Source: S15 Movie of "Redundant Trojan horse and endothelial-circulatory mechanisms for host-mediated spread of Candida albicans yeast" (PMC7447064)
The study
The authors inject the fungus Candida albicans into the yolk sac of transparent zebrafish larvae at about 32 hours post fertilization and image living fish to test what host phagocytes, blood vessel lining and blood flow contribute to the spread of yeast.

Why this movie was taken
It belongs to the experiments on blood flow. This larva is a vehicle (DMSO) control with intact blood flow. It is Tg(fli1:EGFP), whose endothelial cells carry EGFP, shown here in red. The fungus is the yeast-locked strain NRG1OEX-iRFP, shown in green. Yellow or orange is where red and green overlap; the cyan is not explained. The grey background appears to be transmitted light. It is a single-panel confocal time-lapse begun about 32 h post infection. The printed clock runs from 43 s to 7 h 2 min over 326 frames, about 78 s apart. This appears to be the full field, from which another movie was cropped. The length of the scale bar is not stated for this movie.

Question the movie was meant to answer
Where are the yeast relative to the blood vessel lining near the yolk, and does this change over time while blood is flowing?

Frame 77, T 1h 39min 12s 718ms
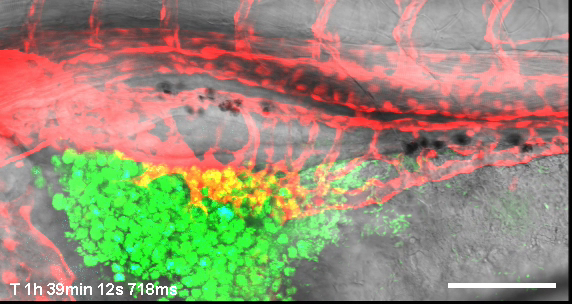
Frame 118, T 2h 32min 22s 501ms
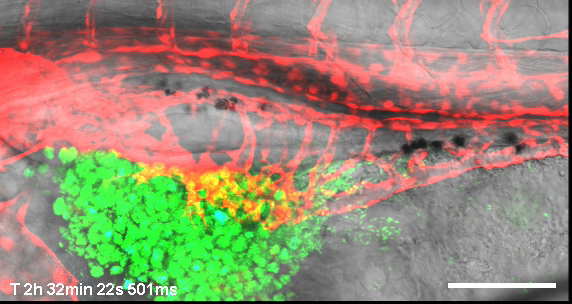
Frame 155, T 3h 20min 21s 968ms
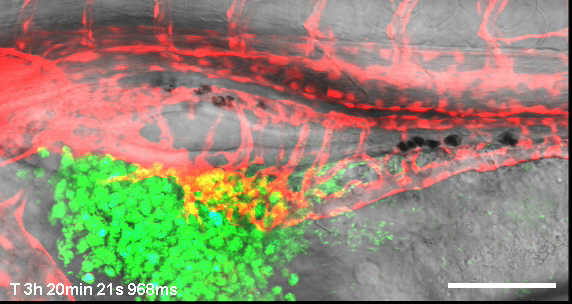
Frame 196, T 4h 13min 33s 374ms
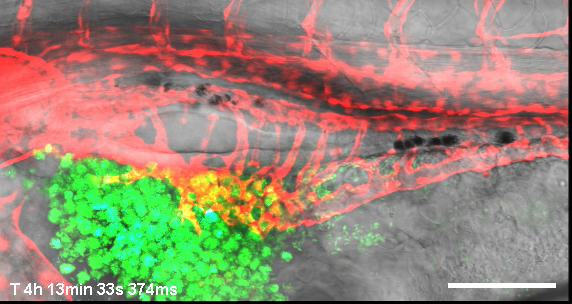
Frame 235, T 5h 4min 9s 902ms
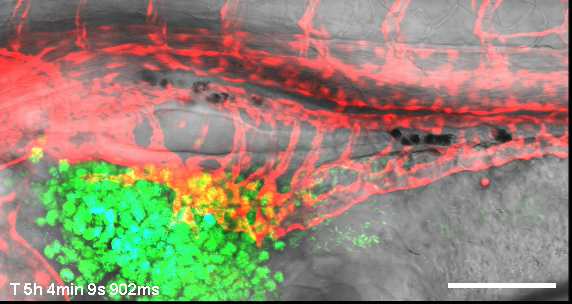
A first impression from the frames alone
An endothelial sprout seems to lengthen headward across the infected mass. Seen: up to about frame 47 the headward end of the EGFP/fungus overlap is a blunt lobe. From about frames 56-75 a thin process extends from it over the clumps. It is longer by frames 112-131, broader by about 155-177, and by frames 251-326 it is a long straight strand separating the dorsal clumps from the rest. The earlier notes do not describe this elongation. Known: subintestinal vessels sprout and remodel over the yolk at this age. Inference: the plexus may be extending or being guided over fungus, so contact could increase because vessel grows onto yeast and not because yeast reach the vessel. A depth shift, or thinning of fungus over an existing vessel, could also reveal it.

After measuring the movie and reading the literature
Vessel sprout lengthens across the fungal mass
In the one infected fish larva that could be examined, a sprout continuous with the gut-vessel network grows headward over the yeast for about five hours, so the two come to overlap more partly because the vessel moves, but whether the fungus causes this is untested and ordinary vessel development is the likelier cause.

What cannot be tested comes first. This is one larva and one headward strand, in a rendered composite. There is no mock-infected time-lapse, and the only other fli1 movie is a tiny crop of another vessel edge. Cause and true contact are therefore open.

What is seen: the movie was made to ask where yeast lie relative to the vessel lining, and it treats the vessel as scenery. The scenery moves. With the red channel alone, the headward end of the EGFP mesh is a blunt lobe at about 50 minutes. At about one hour a thin process appears. Bright cell body then fills in along it, the tip broadens and forks, and a second extension follows. The tip ends about 70 px headward, whichever threshold is used, and stands still for roughly the last hour.

The body does not drift in this period, but the fungus does. Seven patches move 17-30 px headward; phase correlation recovered a known synthetic shift to within about 2 px in that direction. The tip outran all seven, by about 40-53 px, roughly 7-9 um/h if a pixel is near 0.95 um (inferred). It also drew away from a landmark in its own plexus. A second, ventral prong gained only about 12-25 px on its clumps and was present early, so it is weak support.

Could the strand have been there already? Red contrast on its path was at background for 40 frames, then rose about fivefold and fifteenfold. Against that, the first process is so dim that its onset depends on threshold, and green over it fell slightly. A vessel entering from another depth is unlikely, given growth from base to tip, but not excluded.

Overlap in a box around the strand rose from 92 to 698 px, in projection only. The paper passages and figures read do not describe this; they use S15 for yeast crossing elsewhere, and S2 Fig shows overlap in stills.

Is the fungus responsible? This plexus normally grows over yolk with filopodia-bearing buds until about 3 dpf, and this larva is about 64-71 hpf. Normal or delayed growth is simplest. Without infection, though, new sprouts are rare under flow at this age and old ones regress, anterior ones last. Mycobacteria can attract vessels, but yeast-form Candida did not raise FGF-2 in endothelial culture. Extension is about 88% likely to be real; a fungal cause is about 18%. A test: fli1 movies of mock, killed-yeast and live-yeast siblings at 60-72 hpf, counting sprouts that start, persist or regress.

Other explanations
1. Infection starts, guides or preserves the sprout, about 18%. For: it lies over fungus at an age when sprouts normally regress; the smooth tailward vein off the main mass has no such prongs; larvae with recruited phagocytes have high TNFa and IL-1b; mycobacteria drive vessel growth. Against: n = 1 larva, 0 mock; position along the plexus is confounded with fungus; yeast-locked Candida did not raise FGF-2 in cultured endothelium.
2. An existing vessel unmasked by depth change or fungal thinning, about 8%. For: rendered, near-saturated composite; slight fall of green; the dim first process brightens. Against: flat earlier contrast, flat dorsal sharpness, growth in order from base to tip.
3. Passive dragging by the mass: explains 17-30 of the 70 px, but not the other 40-53 px or the thickening. As sole cause under 5%.
4. A separate EGFP-positive cell creeping along, about 5%. Against: continuous with the mesh for hours.
5. Rostral subintestinal vein linking toward the liver (that vessel is described): a form of the best explanation; the headward direction fits; not shown.

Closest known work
Nearest: PMC13723401 (opened, passages): live imaging of leading sprouts of this plexus at 53-72 hpf, which mostly regress once blood flows, anterior ones last. Same vessels, age and reporter; no infection. What is left as new: one sprout seen to start and extend over a yeast mass in a flow-intact infected larva.
PMC4689221 (opened, passages): the plexus expands over yolk by collective migration with filopodia-bearing buds; no infection.
PMC9880963 (opened, passages): mycobacterial granulomas induce vessels through macrophage NFAT and vegfaa; other pathogen and site.
PMC6462958 (opened, passages): Candida hyphae, not yeast, raise endothelial FGF-2; cites Candida-associated angiogenesis in mouse brain and kidney.
PMC6307908 (opened, passages): macrophages enhance Vegfa-driven vessels in zebrafish xenografts; analogy.
PMC3883657 (abstract only): injected Gas6 gives ectopic subintestinal sprouts.
PMC9022829 (search opening only): Cryptococcus causes vasodilation in zebrafish.

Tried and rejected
A first template tracker failed its synthetic-shift test (expected -27, +13.5; got -45.6, +0.3, a rounding error), so its drift values in a check are discarded; corrected and rerun in a check. An automatic cell-front trace was noisy (115 to 133 px at frames 150-160) and not used. The notch trace failed after frame 300. A flicker map for blood flow was swamped by noise over the mass and says nothing about a lumen. Prongs on versus off fungus cannot be compared fairly because position along the plexus differs.

